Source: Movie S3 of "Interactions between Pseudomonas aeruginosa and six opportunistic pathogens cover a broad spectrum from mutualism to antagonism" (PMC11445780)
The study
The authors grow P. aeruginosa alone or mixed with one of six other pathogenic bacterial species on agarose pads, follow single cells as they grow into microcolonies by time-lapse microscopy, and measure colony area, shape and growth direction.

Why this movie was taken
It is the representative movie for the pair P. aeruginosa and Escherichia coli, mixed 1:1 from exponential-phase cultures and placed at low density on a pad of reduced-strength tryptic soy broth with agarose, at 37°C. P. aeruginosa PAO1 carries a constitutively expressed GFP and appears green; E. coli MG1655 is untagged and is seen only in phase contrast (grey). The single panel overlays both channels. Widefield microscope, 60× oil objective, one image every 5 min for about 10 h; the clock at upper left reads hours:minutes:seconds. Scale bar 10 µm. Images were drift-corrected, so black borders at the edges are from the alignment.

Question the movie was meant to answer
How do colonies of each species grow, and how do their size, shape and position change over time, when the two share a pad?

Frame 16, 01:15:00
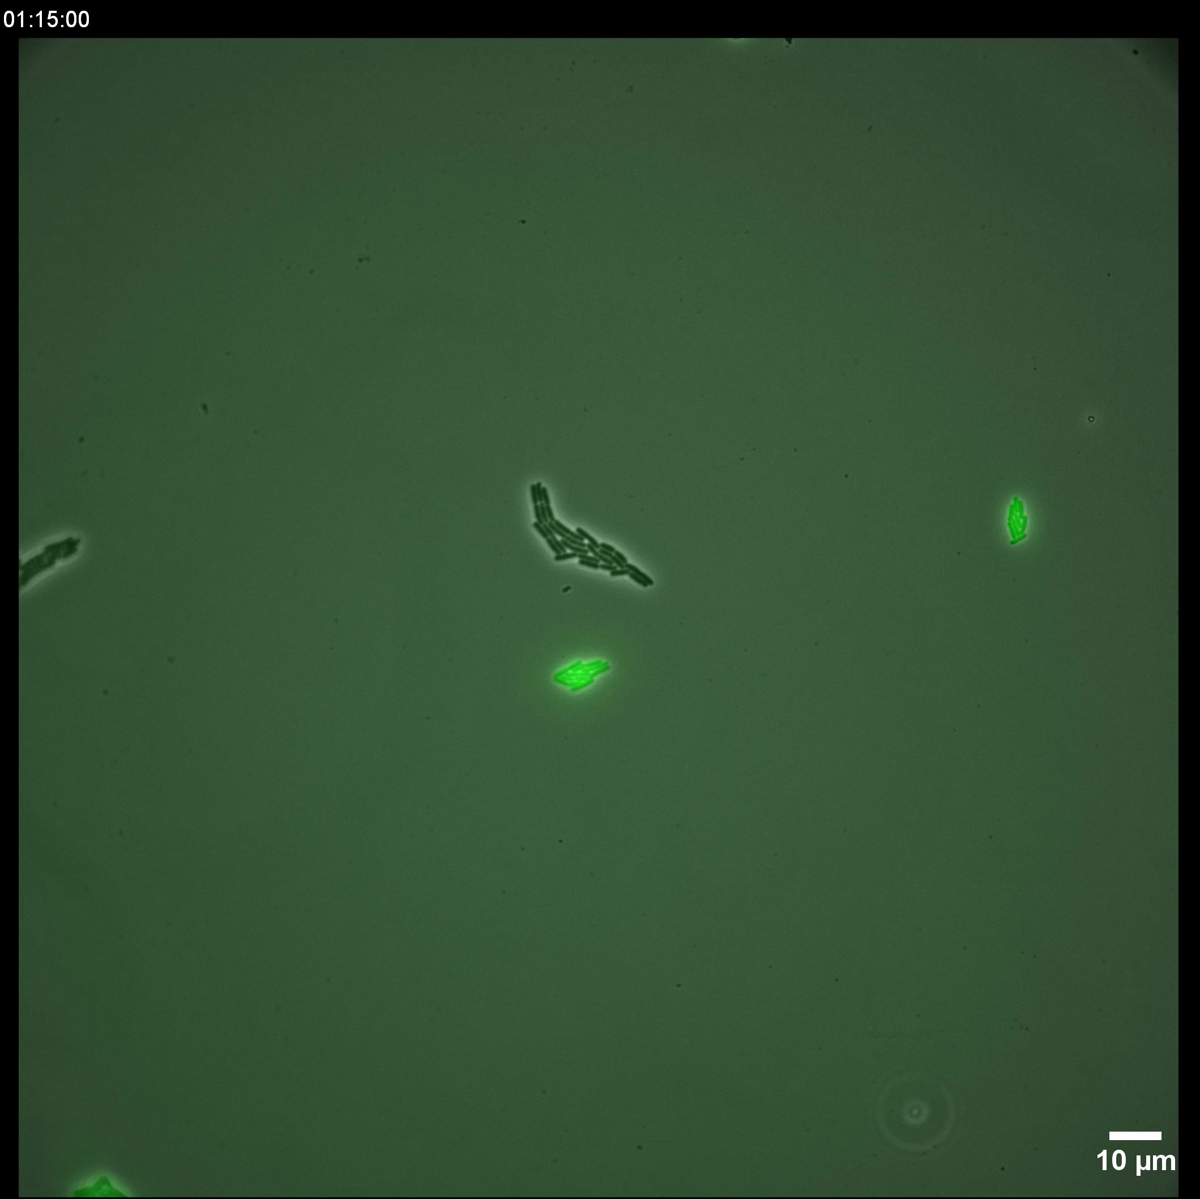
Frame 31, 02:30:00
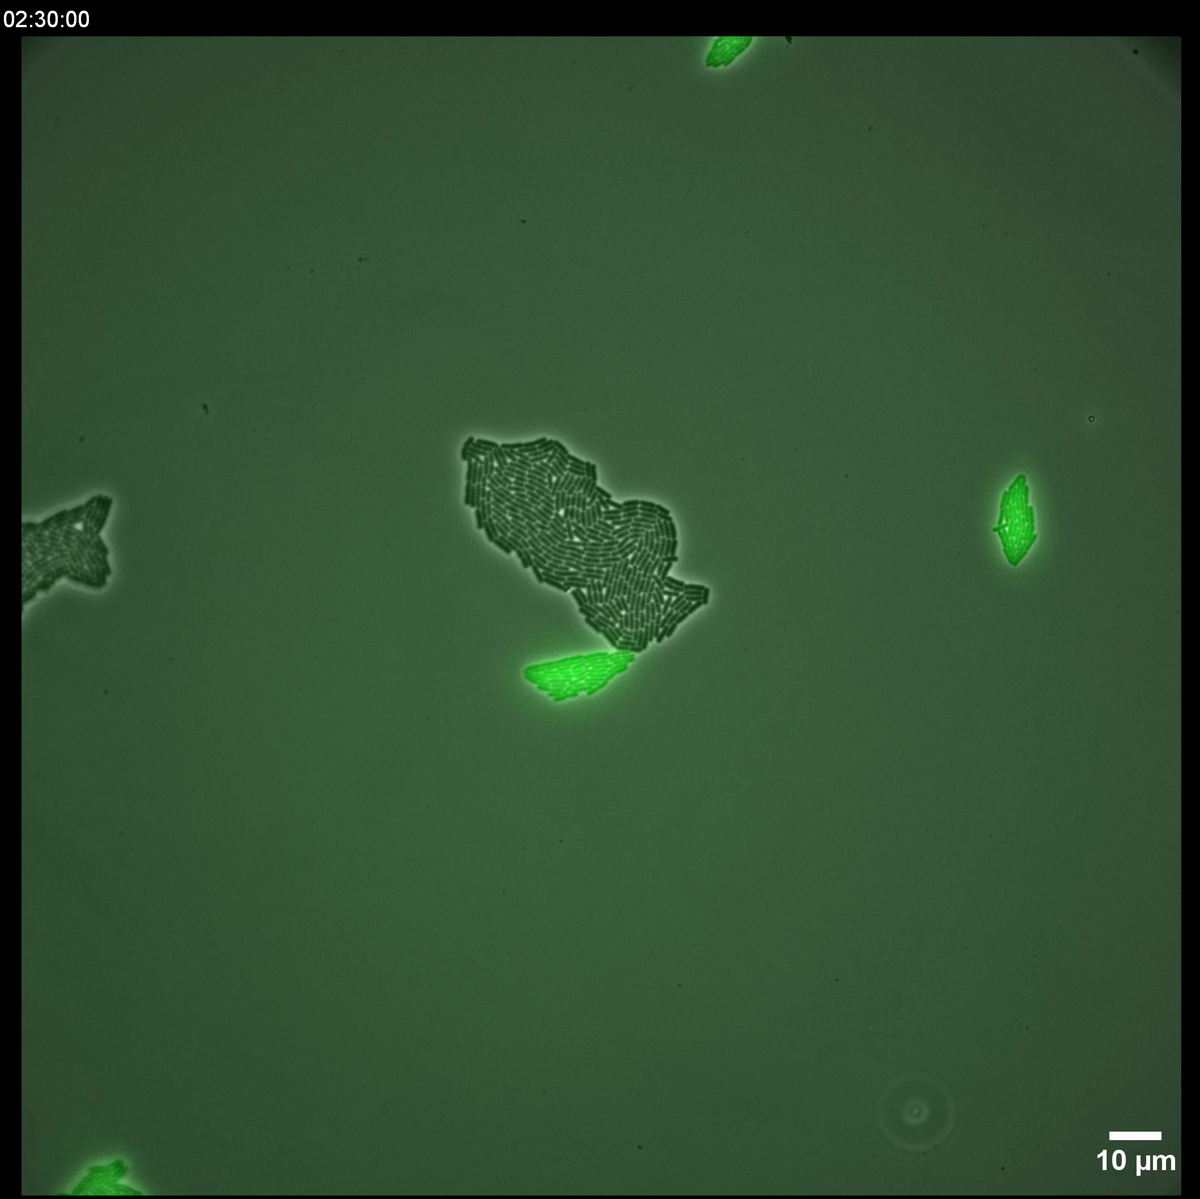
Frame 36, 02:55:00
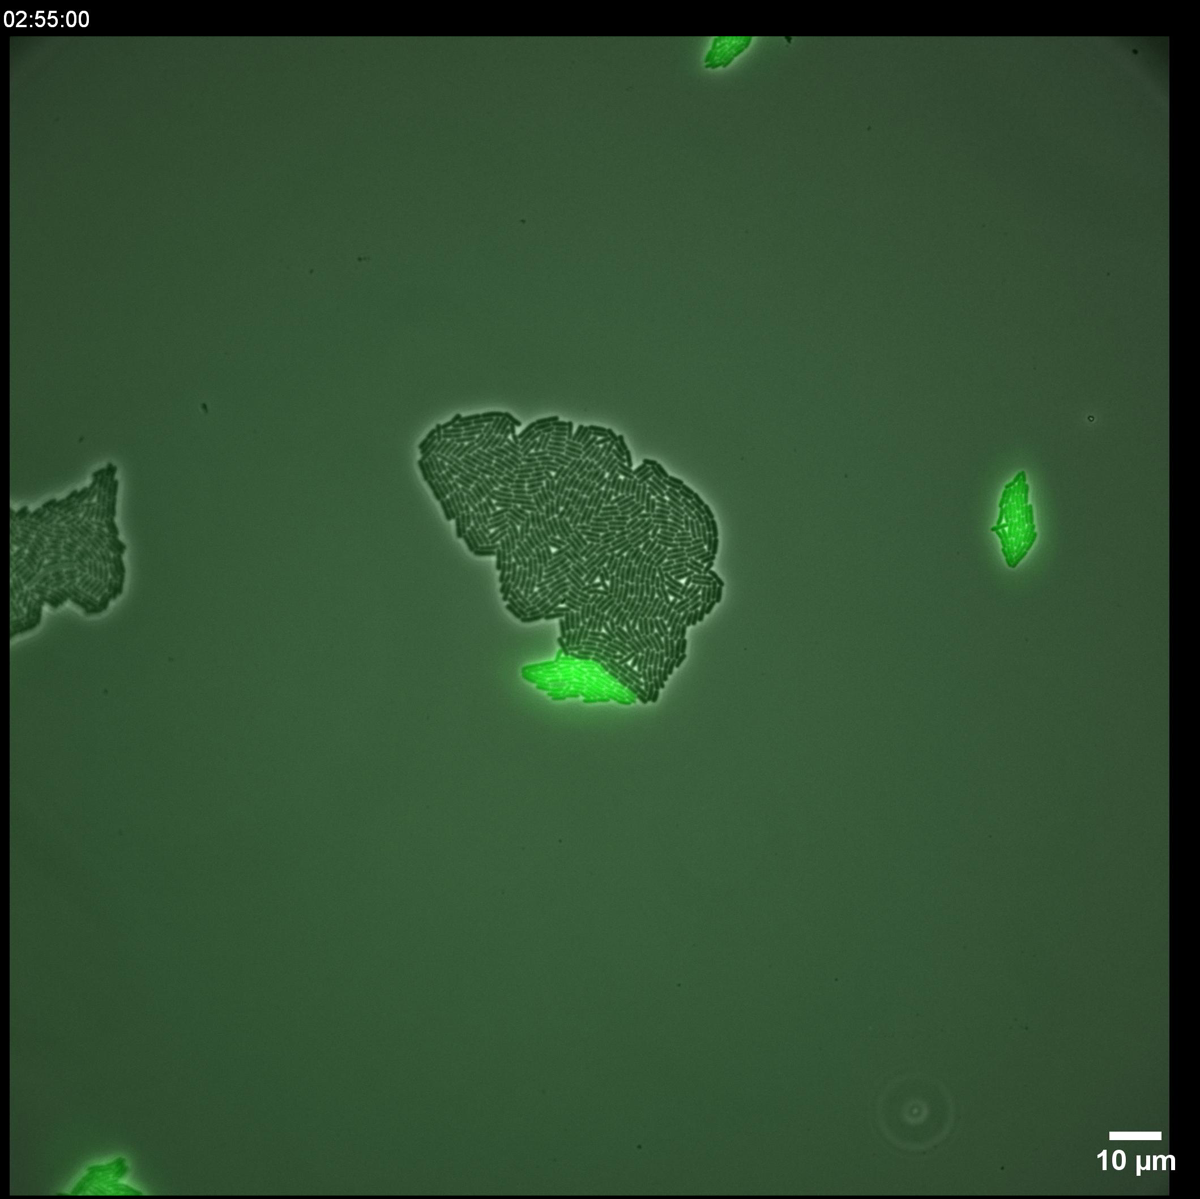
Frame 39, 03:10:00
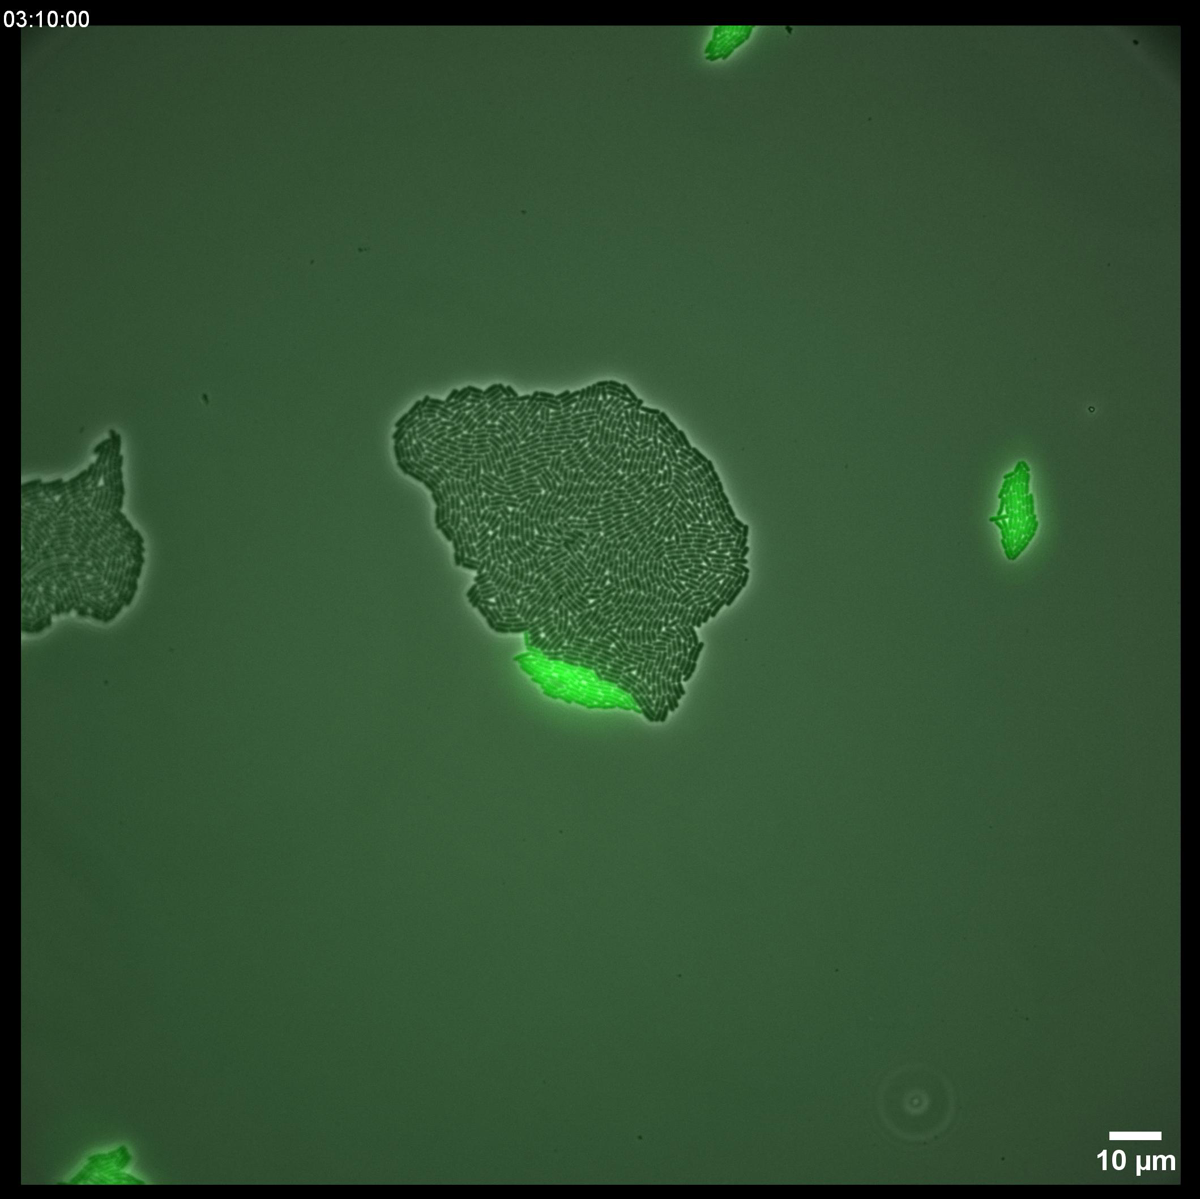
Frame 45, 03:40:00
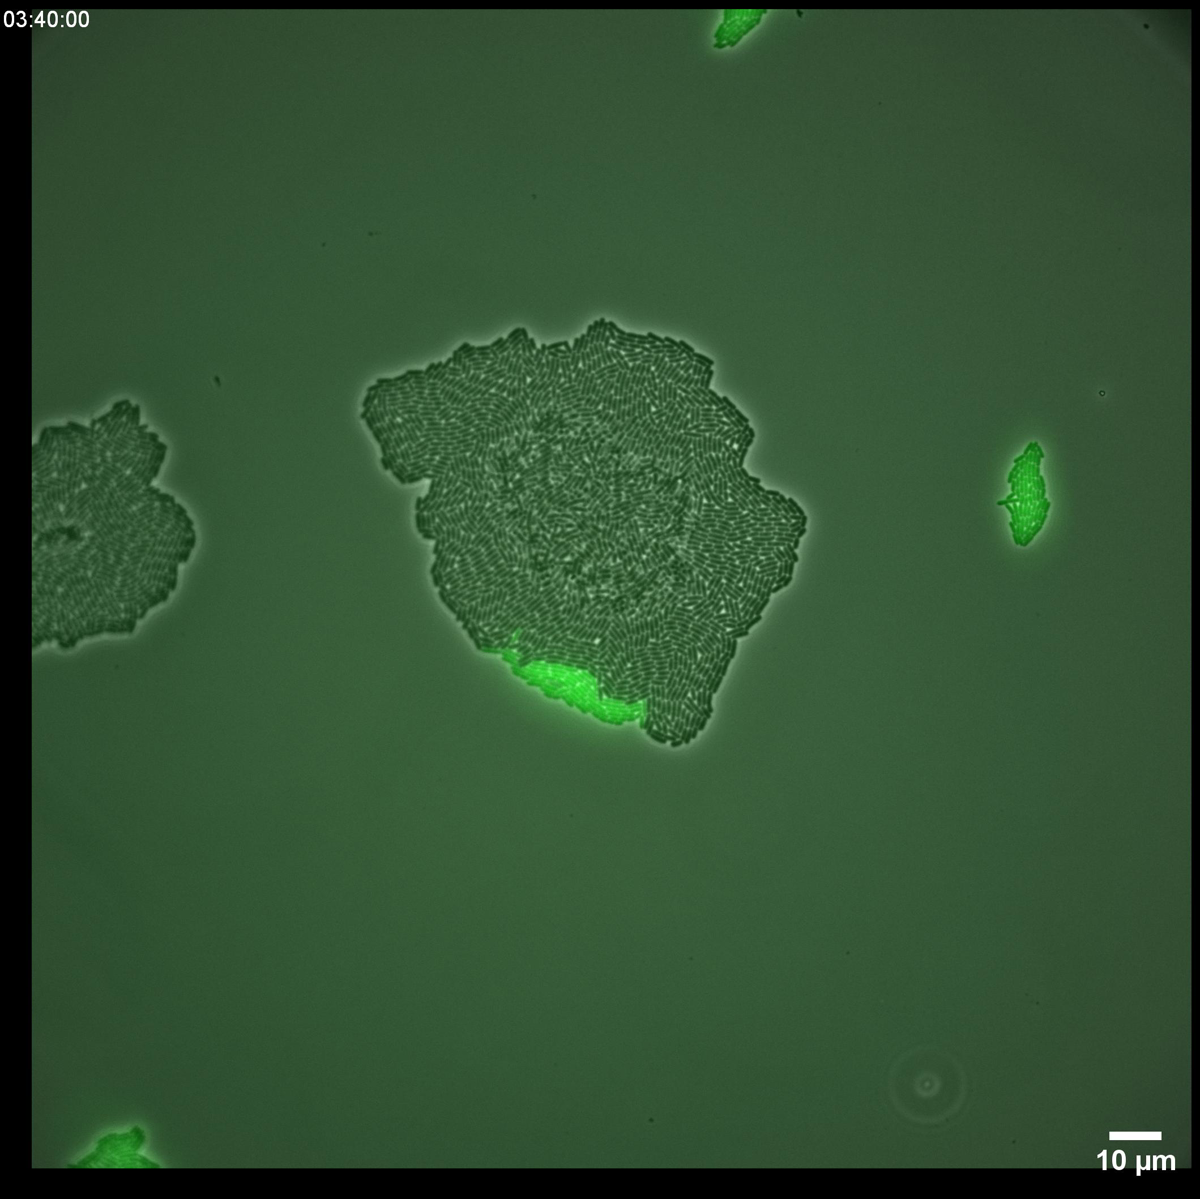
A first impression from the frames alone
E. coli shows a brief growth dip and recovery at the moment P. aeruginosa stalls. Seen: the E. coli sheet slows from a 24 min doubling to its slowest at about 02:10-02:15, recovers by 02:30, then nearly doubles again by 02:55. Inference: one event hits both species, but E. coli adapts within minutes while P. aeruginosa does not. That resembles a short metabolic switch, such as respiration to fermentation or one substrate to another. A temperature or focus disturbance could also cause a shared dip, but would not by itself explain why P. aeruginosa stays slow for hours.

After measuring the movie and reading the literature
E. coli growth stumbles as its neighbour stops
About two hours into the movie both measured E. coli colonies slow to about a third of their growth rate for roughly ten minutes and then largely recover, just as both measured P. aeruginosa colonies nearly stop growing; one other movie (Klebsiella) shows the same pattern, and oxygen running out is the likely but untested cause.

What is seen. The central E. coli sheet doubles about every 21 min until frame 26, falls within two frames to about a third of that rate, and by 02:30 reaches a new plateau with a 28-min doubling. Recovery is about 75%. A second segmentation and a flow measure agree. The left colony, cut by the edge and measured with one threshold, dips at the same frames: 2 of 2 E. coli colonies. Both measured P. aeruginosa colonies fall from about 11% per frame to about 0.5% over frames 27-30 while GFP drops 13-18%. Contact comes later. Clock and background are clean; sharpness steps up 19% at frame 27, so a small focus change is possible, but it cannot explain the flow result or the lasting stall.

The Klebsiella movie repeats it. At frame 22, 6 of 6 tracked Klebsiella colonies drop to about 37-54% of their rate and reach about 66-90% by frame 25, while 4 of 4 P. aeruginosa stall. That is one clear repeat in five movies. With A. baumannii both species slow together, 5 of 5 A. baumannii stop, but P. aeruginosa keeps growing slowly. E. faecium dips too weakly to count; S. aureus and B. cenocepacia do not test it.

What is untested. The cause. Oxygen was not measured and no monoculture movie is available. The simplest account is that oxygen runs out in an enclosed pad: species that can ferment re-tool, P. aeruginosa stalls. Against it stand the channels cut for oxygen, unaffected P. aeruginosa fitness on pads beside Klebsiella in the same frame, continued P. aeruginosa growth beside A. baumannii, an eightfold spread in biomass at the event, and the paper's finding that E. coli gains in co-culture. Exhaustion of a shared nutrient with a diauxic pause remains open. An inhibitor from the neighbour does not explain why the neighbour dips, and an instrument fault does not explain a lasting stall in one species at different times.

The paper reports the weak P. aeruginosa growth as exploitation and suggests force, secreted compounds, contact killing or volatiles; the text and the figures opened (2 and 3) do not show the dip. Figures 4-7 were read by caption only. Anoxia made by P. aeruginosa in agarose is known (PMC8119678), and an E. coli lag on losing oxygen is established knowledge, so this is a new case of a known kind. What is left as new is the paired dip and stall on one pad in two movies, a reason to test oxygen before reading these two interactions as antagonism.

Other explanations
1. A shared preferred nutrient runs out, with a diauxic lag in E. coli (about 0.18). For: a dip followed by a lower plateau is its classic form; E. coli slows again from about frame 39. Against: P. aeruginosa nearly stops on rich medium that still feeds about two further E. coli doublings, and its GFP falls. Not excluded.
2. Inhibitor or volatile from the neighbour (about 0.07). For: in this movie P. aeruginosa stalls before contact; the authors infer a volatile from Klebsiella. Against: the supposed producer dips in the same frames, 2 of 2 E. coli and 6 of 6 Klebsiella.
3. Temperature, focus or other instrument disturbance (about 0.04). For: global in the field; a sharpness step at frame 27. Against: a stall lasting hours in one species only, repeated at another time in another movie. Focus was not measured in the Klebsiella movie and there are no temperature logs.
4. Segmentation or second-layer growth (about 0.01). Against: two segmentations and flow agree; a second layer is first visible at about frame 41.

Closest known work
Nearest opened: PMC8119678 (by keyword). P. aeruginosa PAO1 microcolonies make agarose anoxic, onset set by seeding density, measured with sensors. Same: anoxia from respiration in agarose. Differs: one species, nitrate supplied, transition over hours, no fermenting neighbour.
PMC10318409 (opened by keyword): E. coli MG1655 imaged every 5 min at 21% or 0% oxygen, with similar steady growth rates (0.55 and 0.52 per h). Differs: only the switch to oxygen is tested, not its loss; minimal medium.
PMC8426923 (opened by keyword): same lab and pad method with oxygen channels; no synchronous stall in the passages seen.
PMC3640066 (not opened; abstract): growth arrest of single E. coli in a glucose-lactose shift, the rival's precedent.
PMC3073907 (not opened; abstract): says oxygen declines in sealed agar pads.
Left as new: the simultaneous dip of the fermenter and stall of P. aeruginosa on one pad, in two movies. I did not find it in ten or fewer searches, most returning loosely related papers, so absence from print is weakly supported.

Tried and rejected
First segmentations failed on bright gaps in colonies; a batch run returned nothing and was rewritten. E. coli areas after about frame 44 in a check are unreliable. The stricter threshold for the left E. coli colony failed intermittently from frame 21. S. aureus area is unreliable. The oxygen budget across movies varied about eightfold and does not support a single threshold. Brightness and clock faults were not found; a small sharpness step at frame 27 was. The reader's idea that the neighbour stays slow is right, but E. coli recovery is partial, not full.

